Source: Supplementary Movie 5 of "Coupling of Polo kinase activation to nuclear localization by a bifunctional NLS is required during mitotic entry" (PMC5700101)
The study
The authors examine how the activity and the location of Polo, a kinase that controls mitosis, are regulated as cells enter mitosis. They express normal and mutant forms of Polo fused to GFP in cultured fly cells and in embryos.

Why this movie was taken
It is one of a set filming different Polo-GFP forms in cultured Drosophila D-Mel2 cells (stable line, copper-inducible expression). Here the form is T182D, in which threonine 182 in the activation loop of the kinase domain is replaced by aspartate to mimic phosphorylation. Three panels, left to right: Polo T182D-GFP (green), RFP-Lamin (red, marks the nuclear envelope), and the merge. Spinning-disk confocal, one frame every 3 min; the printed clock runs from -66 to 6 min, with 0 set by the authors at nuclear envelope breakdown, judged from RFP-Lamin. Scale bar 5 µm.

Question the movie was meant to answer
Where in the cell is this form of Polo, and does its distribution change over time relative to the nuclear envelope?

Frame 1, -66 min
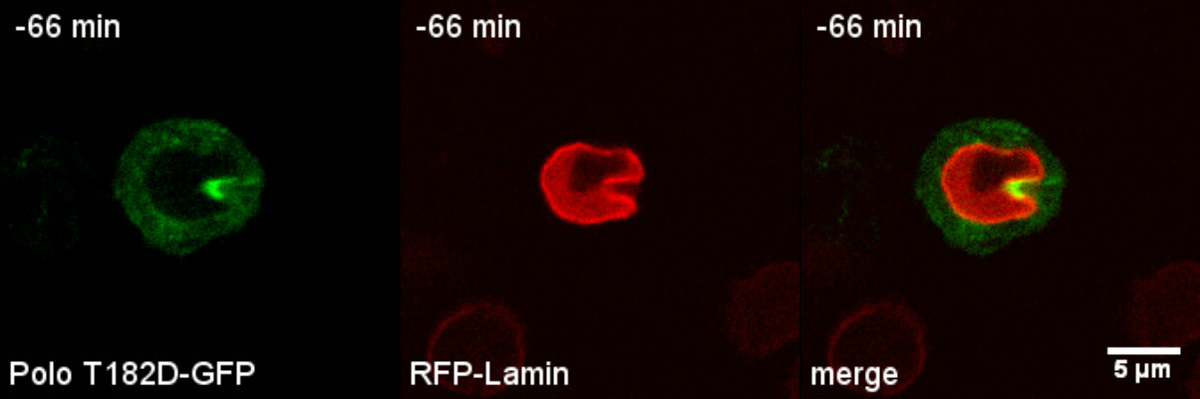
Polo kinase helps drive a cell into mitosis, and many of its targets lie on both sides of a nuclear envelope that is still closed when entry begins. Polo has a kinase domain, switched on by phosphorylation of T182 in its activation loop, and a Polo-box domain that docks it to partners at centrosomes, kinetochores and, in flies, on microtubules through Map205. The aspartate at 182 imitates the activating phosphate and raises kinase activity in vitro (PMC3265468), so the movie asks whether a Polo locked in that state sits in the cytoplasm or passes into the nucleus, and when, relative to lamina breakdown.

At 66 minutes before breakdown, the cell keeps its nucleus sealed: RFP-Lamin forms a continuous rim, with some nucleoplasmic lamin around a lamin-poor region that is probably the nucleolus. Polo T182D-GFP fills the cytoplasm at about three times its level inside the nucleus, so the phosphomimetic has not made it mainly nuclear at this stage. The envelope folds deeply inward on one side, and Polo is most concentrated at the tip of that cleft, on its cytoplasmic side, with a fainter line running from it out to the cell edge. This pool may be Polo at a centrosome or on microtubules pressing into the nucleus, but without a marker for either I can't tell.

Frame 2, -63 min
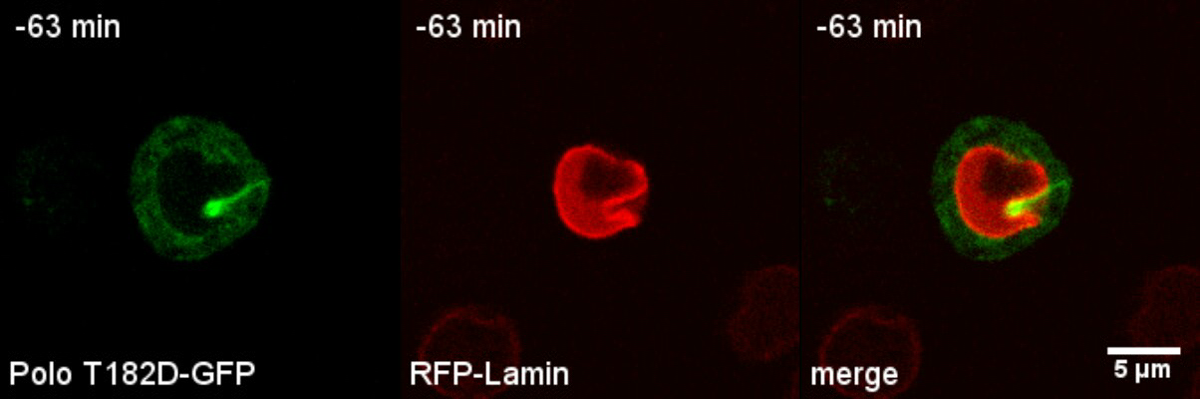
Polo T182D is still kept out of a closed nucleus, and its cleft pool now resolves clearly as one end of a fibre. A compact focus sits at the inner end of the fold, and the strand that was faint at -66 min is now sharp and continuous, running straight out through the mouth of the cleft to the cell edge, where the cell comes to a slight point. A focus with a strand fits Polo docked on a microtubule bundle, perhaps anchored at a centrosome, and strengthens the microtubule reading over a simple pocket of trapped cytoplasm. In flies, Map205 is known to hold Polo on interphase microtubules (PMC11682627), so that is one candidate tether; a leftover bundle from the previous division is another. The strand probably moved further into the focal plane rather than forming anew.

The nucleus bends with it: the cleft has tilted and narrowed, while RFP-Lamin still lines both its walls, so this is reshaping, probably under cytoskeletal force, and not breakdown.

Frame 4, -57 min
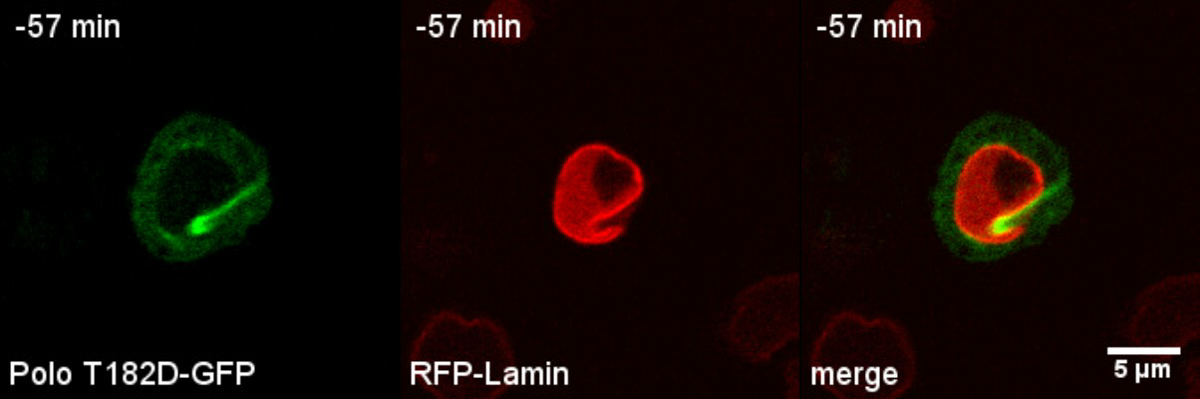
The Polo-bearing fibre behaves like a bundle of several filaments converging on one focus, and the nucleus moulds itself around it. Partway through this interval the single strand splayed into at least two finer ones that spread from the focus toward the cell edge. By -57 min Polo again marks one straight strand, now thicker and brighter along its length. Such a fan is what microtubules radiating from an organising centre would give, so it favours a centrosome at the focus and makes a leftover division bundle somewhat less likely. Filaments drifting through the focal plane could also explain the splitting and rejoining.

The focus has shifted deeper along the nucleus, and the envelope wall beside the strand has straightened to follow it, leaving a thin nuclear lobe on the other side. That suggests a stiff bundle pressing on a pliable envelope. RFP-Lamin remains continuous and nuclear Polo stays low, so neither entry nor breakdown has begun.

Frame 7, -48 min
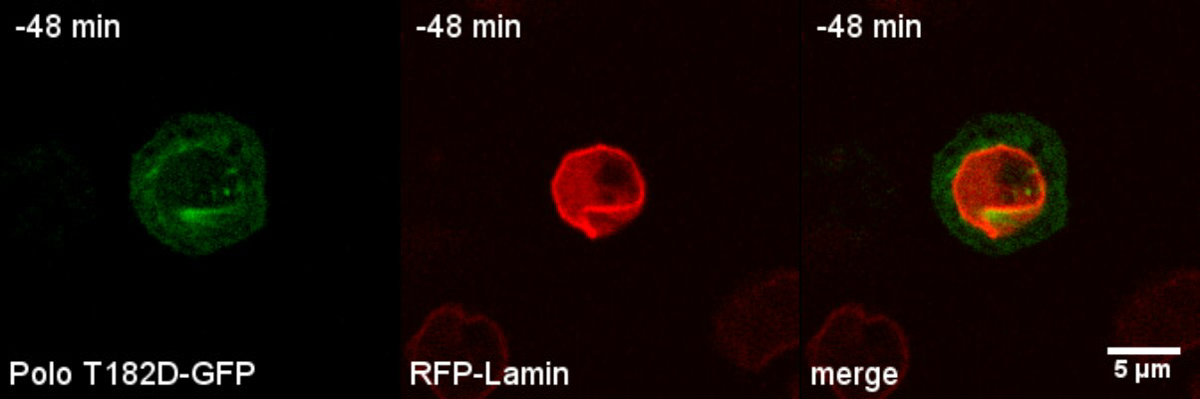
Polo T182D has begun to enter the closed nucleus, both as small foci and as a diffuse pool, while the microtubule-like bundle loses its hold. One dot is clear at -51 min and a few by -48 min, beside the lamin-poor, probably nucleolar, region. Fly centromeres often cluster around nucleoli, so these may be Polo docking on centromeres or early kinetochores, as endogenous Polo does in early prophase in fly cells (PMC3265468). Small cytoplasmic pockets in envelope folds remain possible, although RFP-Lamin does not visibly outline the dots. Diffuse nuclear Polo rises over the same minutes, roughly doubling from its -57 min level and coming close to the slightly dimmed cytoplasm at -48 min. Import therefore starts together with focal docking.

Meanwhile the bundle broadened at -54 min, then splayed within the cleft and shrank to a dimmer, short band along the envelope, no longer reaching the cell edge. The cell lost its point and rounded, and the nucleus became more compact, though still folded. Filament disassembly or Polo release could explain this, as could the bundle tilting out of focus. RFP-Lamin remains continuous.

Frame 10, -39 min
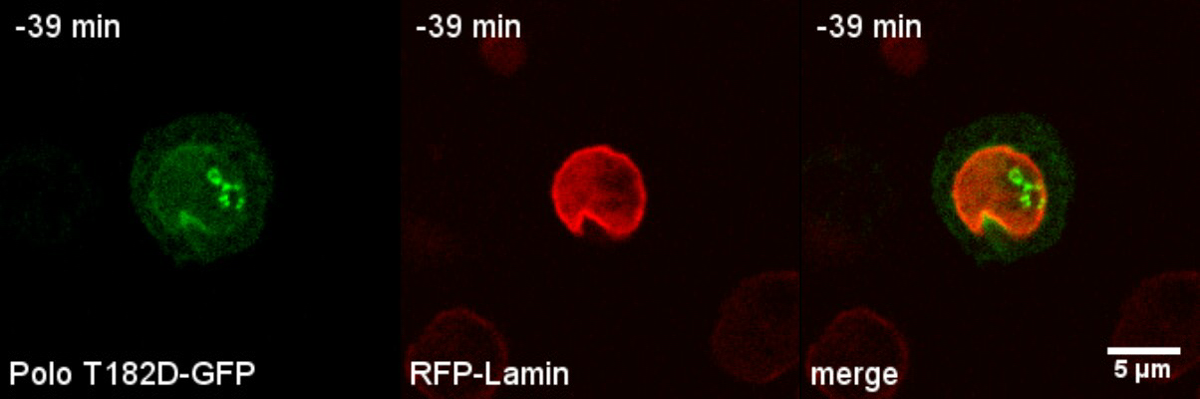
Polo T182D is now accumulating inside a nucleus that is still closed, well before breakdown. Its foci multiplied and brightened by -45 min, formed a strong cluster by -42 min and are the brightest Polo structures in the cell at -39 min, one of them ring-shaped. The diffuse nuclear pool overtook the cytoplasm by -45 min and is about twice as bright at -39 min, while the cytoplasm dims. Gain on one side with loss on the other fits transfer of existing Polo into the nucleus. Leakage alone would only level the two pools, so net import, or retention on nuclear binding sites, must be at work behind the continuous RFP-Lamin.

The foci sit in and around the lamin-poor region, which itself has become less distinct, perhaps as the nucleolus begins to reorganise. Clustered centromeres remain the likeliest docking sites, though no centromere marker confirms it. Their growth without any lamin outline makes the earlier option of cytoplasmic pockets unlikely.

The cytoplasmic band shortened to a small focus at the cleft tip, consistent with a centrosome left after its microtubules shrank or tilted away. Release from microtubules might feed the nuclear pool, but the movie shows only the coincidence.

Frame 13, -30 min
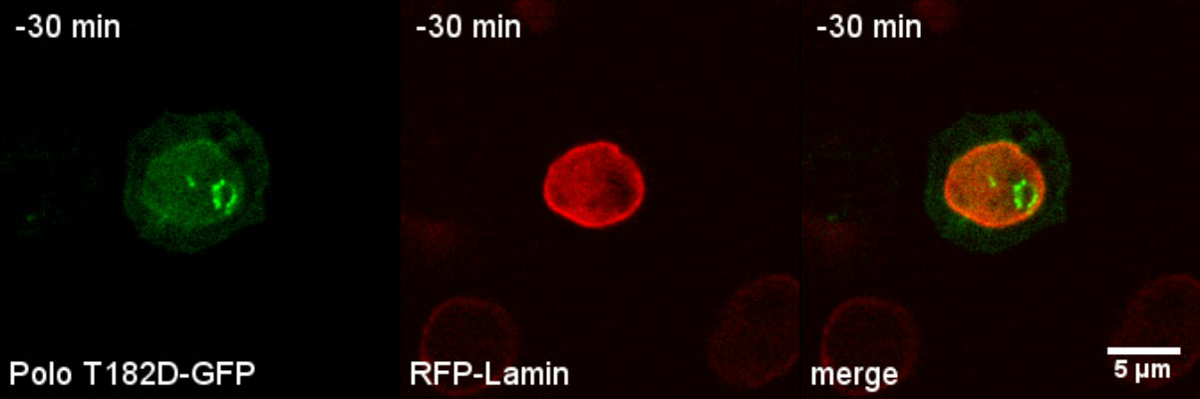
The nucleus springs back into a smooth oval as the Polo-bearing structure that indented it disappears, with breakdown still half an hour away. The cleft became shallow by -36 min, was only a slight concavity at -33 min and is gone at -30 min. Polo's focus at its tip faded in step. Loss of a microtubule load would let the elastic lamina round up, although the cleft and focus could also have moved out of the focal plane.

Inside, the Polo T182D foci have rearranged more than multiplied: the cluster became a beaded ring around a Polo-poor centre, with one separate spot deeper in the nucleus. The ring surrounds the lamin-poor region, as expected if centromeres gather around the nucleolus, though Polo on nearby heterochromatin is possible. That region has shrunk and is no more distinct than at -39 min, so nucleolar reorganisation remains possible.

Diffuse Polo is now about two and a half times brighter in the nucleus than in the cytoplasm, while RFP-Lamin stays continuous, so nuclear accumulation keeps growing behind a closed envelope.

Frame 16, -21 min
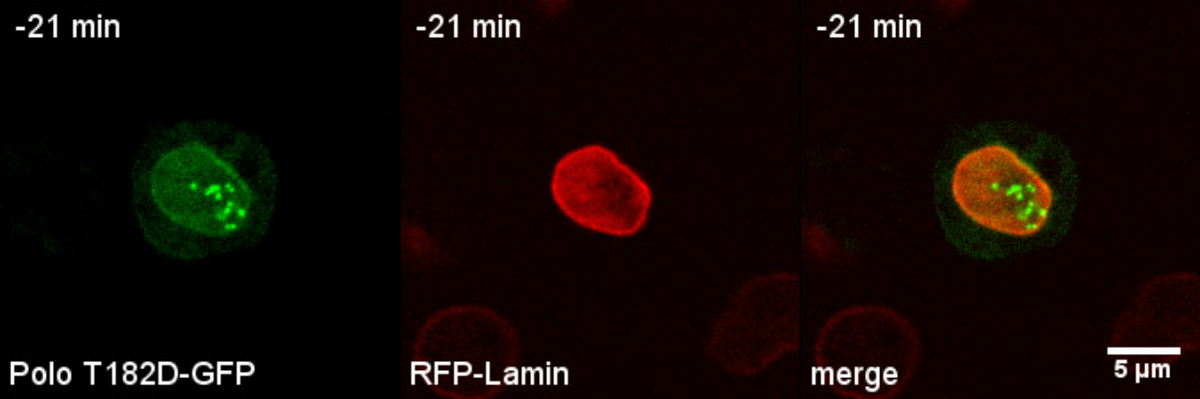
Polo T182D's nuclear sites are coming apart into separate units, as expected if centromeres leave a shared nucleolar cluster while chromosomes prepare for mitosis. The beaded ring opened at -27 min, and by -24 min it had become about ten discrete dots. At -21 min these stretch in two loose groups from the lone inner spot to the envelope. Compact, countable dots fit individual centromeres or assembling kinetochores better than a continuous heterochromatin coat, though some may simply have entered the focal plane. The lamin-poor region fades further as its ring disperses, consistent with the nucleolar disassembly seen in S2 cells in prophase (PMC3448598).

Diffuse Polo is now nearly four times brighter than the dimming cytoplasmic pool, so the nuclear bias is growing behind a continuous lamina. A Polo rim appears along one side of the nucleus, and lamin is no brighter there than elsewhere, so this is a genuine local pool at the envelope and not lamin signal bleeding through. Polo is also known at the envelope in early prophase in fly cells (PMC3265468).

The nucleus elongates and flattens on that same side, which faces a round, Polo-free, vacuole-like body. Pressure from that body or renewed cytoskeletal force could flatten it.

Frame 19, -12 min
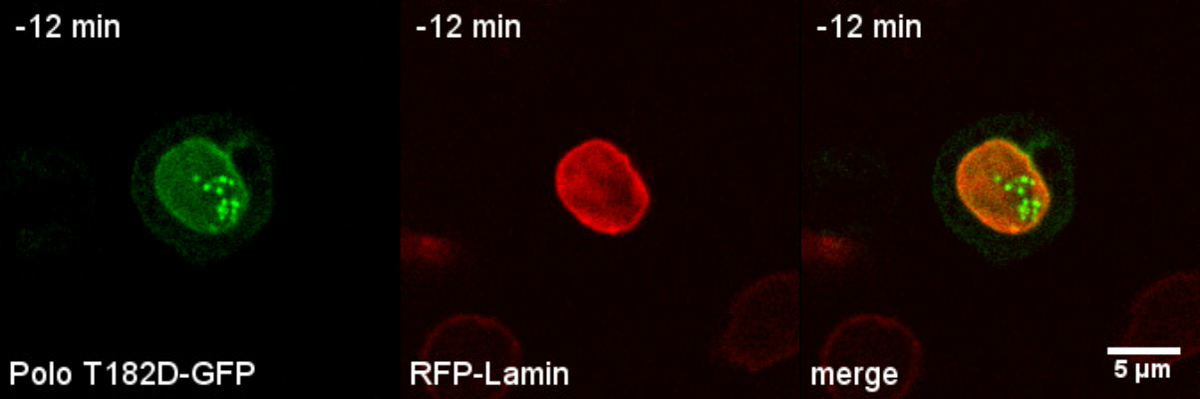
Polo T182D now holds a nearly steady state: concentrated in the nucleus and docked on discrete sites, behind a lamina that is still continuous 12 minutes before breakdown. The nucleoplasm is about four times brighter than the thin cytoplasmic pool, so import or nuclear retention is being maintained. About a dozen foci persist in the same two loose groups and shift only slightly relative to one another. Such stable, separate sites fit centromeres or assembling kinetochores on condensing chromosomes. The lone inner spot dims, probably by slipping out of focus. A weak lamin-poor zone is still visible around the foci and has not faded further, so the frames give no further support for nucleolar disassembly.

Outside, a small Polo patch sits against the envelope, where the nucleus bears a shallow dent; it shows at -18 and -12 min and is faint between. It could be a centrosome recruiting Polo and pushing on the lamina, but it also borders the vacuole-like body, so squeezed cytoplasm is possible. The nucleus as a whole is slightly less elongated, yet its side toward that body stays flat and keeps the strongest Polo rim, so the flattening is lasting.

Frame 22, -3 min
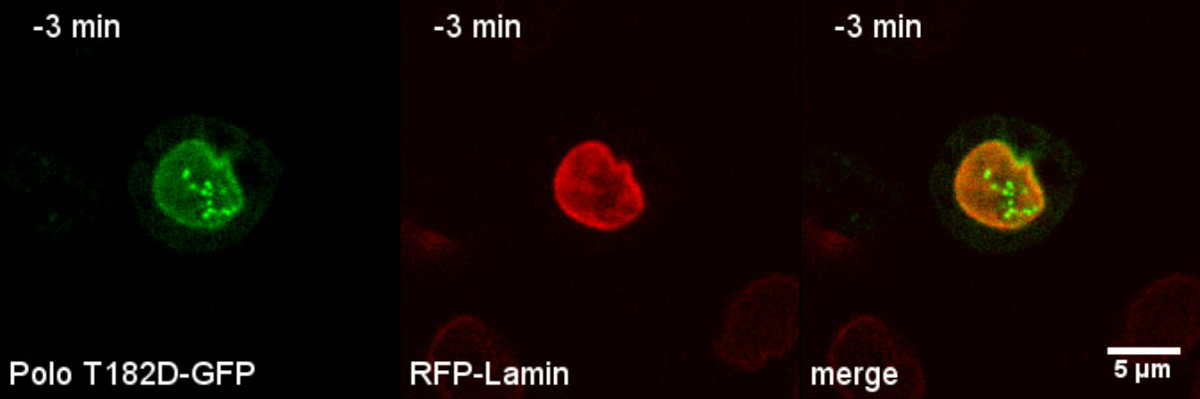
The nuclear envelope is being deformed locally in the last minutes before breakdown, and its barrier shows the first sign of giving way. The side facing the vacuole-like body was flat at -9 min and slightly angular at -6 min. It then buckled within one interval into a sharp notch at -3 min, with Polo enriched along it. In S2 cells, fly mitosis opens with fenestrations near the poles, where the envelope folds, probably under astral microtubules (PMC6003134), so this strengthens the centrosome reading of the outer Polo patch. Without a marker, pressure from the neighbouring body or cytoplasm filling the fold remains possible.

RFP-Lamin follows the notch without a visible gap, but a trace of it is already measurable in the cytoplasm at -3 min and the nucleoplasmic pool has slipped slightly. Some soluble lamin is probably escaping, or passing out through a small opening out of plane. Polo has not followed: diffuse Polo inside is still about five times the cytoplasm.

Polo keeps about a dozen discrete foci, but several now lie in a row by the envelope at the end of the nucleus away from the notch, consistent with centromeres moving as chromosomes condense or the nucleus deforms. The lamin-poor area around them has become patchier, perhaps where condensing chromatin excludes lamin.

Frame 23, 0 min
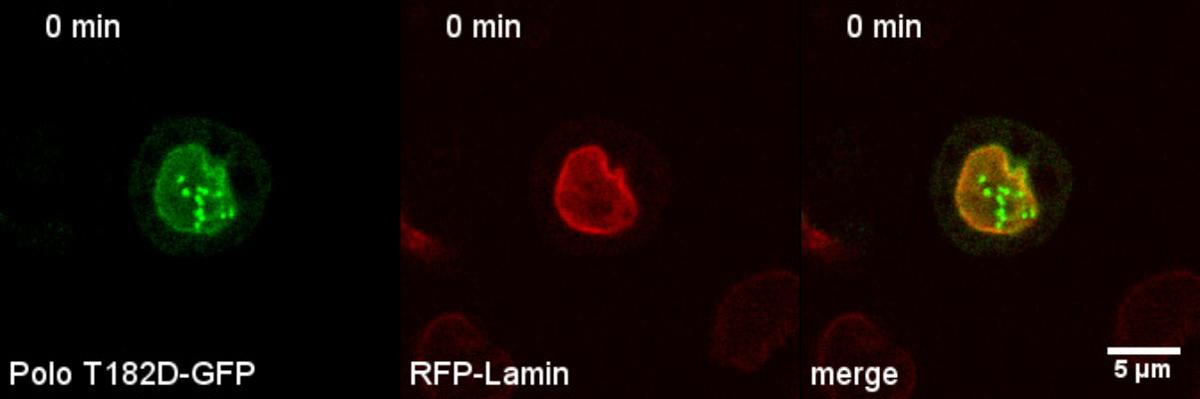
The nucleus is losing its barrier to soluble lamin, while most of the lamina still stands. RFP-Lamin drops by about a fifth in the nucleoplasm, and the trace in the cytoplasm becomes a plain haze, as expected if soluble lamin escapes through a leaky envelope. The rim remains largely continuous, with no visible gap. S2 cells likewise begin prometaphase with an envelope that is open only at local fenestrations (PMC6003134), so a leak before wholesale collapse would fit.

Diffuse Polo T182D does not leave with the lamin: it stays about five times brighter inside than outside, and the cytoplasm gains none. Polo is therefore probably held in the nuclear region by binding, or still being imported faster than it leaks. It is brightest along the envelope and on the notched side. The foci hold their Polo, with several now in a short row, as expected for kinetochores on condensing chromosomes.

The notch deepens and keeps its lamin lining, which fits continued pulling or pushing on the envelope, probably from a centrosome. The cell outline is nearly circular, as it has been on and off for most of the film, so rounding is not a new step here.

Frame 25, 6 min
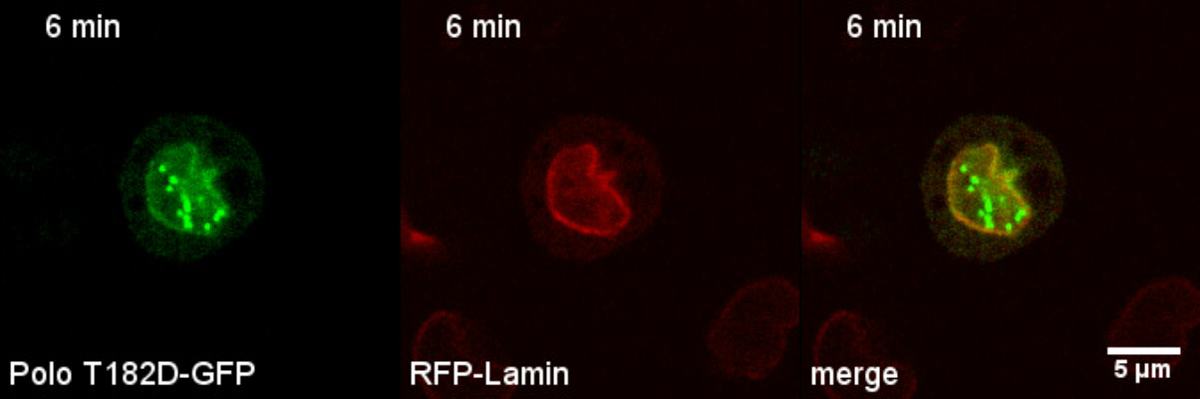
The nucleus keeps leaking lamin while its lamina comes down slowly. RFP-Lamin dims further inside and its cytoplasmic haze strengthens, yet a thinned rim persists at 6 min, weakest around the notch. In fly spermatocytes, B-type lamin also opens only around the spindle poles and otherwise stays in place through division (PMC5004606). Diffuse Polo T182D scarcely evens out: the cytoplasm brightens only slightly and the nuclear region stays about five times higher, so Polo probably binds chromatin, forming spindle or lingering envelope membranes.

The notch deepens into a sharp fold, and Polo there now blends into the nuclear pool, as if the boundary is failing where a probable centrosome presses. Without a microtubule marker, folding alone could explain this.

Polo's foci stay bright and regroup, several merging into a short rod by 3 min and a beaded row by 6 min, others gathering along the envelope. Early microtubule capture of kinetochores could do this, but no metaphase plate has formed.

Overall, this Polo overtook the cytoplasm about 45 minutes before breakdown. In the companion wild-type cell that happens only 9 to 6 minutes before, and in the T182A cell Polo stays out until about breakdown. Wild-type Polo therefore also enters a closed nucleus. The long lead here could mean earlier import or delayed breakdown, and one cell of each cannot decide.

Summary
Polo T182D moves from the cytoplasm into a nucleus that is still closed, then stays there, diffuse and docked on discrete sites, as the envelope begins to fail. At -66 min it was mainly cytoplasmic and concentrated in a deep nuclear cleft, at the end of a strand that was probably a microtubule bundle and was sharpest from -63 to -54 min. Between -51 and -48 min, as this strand shrank, Polo foci appeared inside the nucleus and diffuse nuclear Polo rose with them. It overtook the cytoplasm by -45 min and was twice as bright by -39 min. The cleft was gone by -30 min, when the foci formed a ring around the lamin-poor, probably nucleolar, region. By -21 min the ring had become separate dots, probably centromeres or assembling kinetochores, and the nuclear pool was nearly four times the cytoplasm. At -3 min a notch formed in the envelope and a trace of RFP-Lamin reached the cytoplasm, becoming a plain haze at 0 min. Nuclear Polo did not fall. By 6 min a thinned lamin rim remained, and bright Polo foci had gathered into rows.

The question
The movie answers the localisation question clearly for this one cell. Polo T182D starts cytoplasmic (about threefold, -66 min), nearly reaches parity at -48 min, is nuclear from -45 min, and is about twofold nuclear at -39 min, two and a half-fold at -30 min and fivefold at -3 min. RFP-Lamin stays continuous throughout, and its first leak is seen only at -3 min, so accumulation precedes breakdown by about 45 minutes. After 0 min the diffuse nuclear pool stays about five times the cytoplasm, and the foci persist. A phosphomimetic residue alone therefore did not keep Polo nuclear at all times. In the paper's companion movies, wild-type Polo passes parity only between -9 and -6 min, and T182A stays out until about breakdown. That fits T182 modification favouring entry, but with one cell of each form, and a clock set to breakdown, it cannot separate earlier import from later breakdown. Import and nuclear retention also look alike here.

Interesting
First, the nuclear cleft relaxed as its Polo-bearing strand faded (-48 to -30 min). Microtubules may indent the interphase nucleus and hold Polo until entry. I am moderately confident of the link, less of its cause, since focal drift could contribute. Imaging tubulin and a centrosome marker in z-stacks, with microtubule depolymerisation or Map205 depletion, would test it.

Second, foci and diffuse nuclear Polo rose together (-51 to -45 min), and the foci then opened from a perinucleolar ring into dots (-30 to -21 min). Centromeres may capture Polo as soon as it enters and then decluster. I am fairly confident of the sequence, moderately of centromere identity; Polo is known at centromeres in early prophase in fly cells (PMC3265468). CID (fly CENP-A) and fibrillarin markers, plus photobleaching of foci, would test it.

Third, lamin leaked out while Polo did not (-3 to 6 min), as a notch formed with Polo along it and the rim outlasted the leak. In the wild-type and T182A cells the rim had broken up by 3 min, so lamina loss looks slower here. Polo may be held by binding near chromosomes, and a centrosome may help open the envelope locally. I am confident that Polo stays, unsure of the rest, because a vacuole-like body lies nearby. Photobleaching nuclear Polo, and centrosome and nuclear-pore markers with dynein inhibition in many cells, would test it.

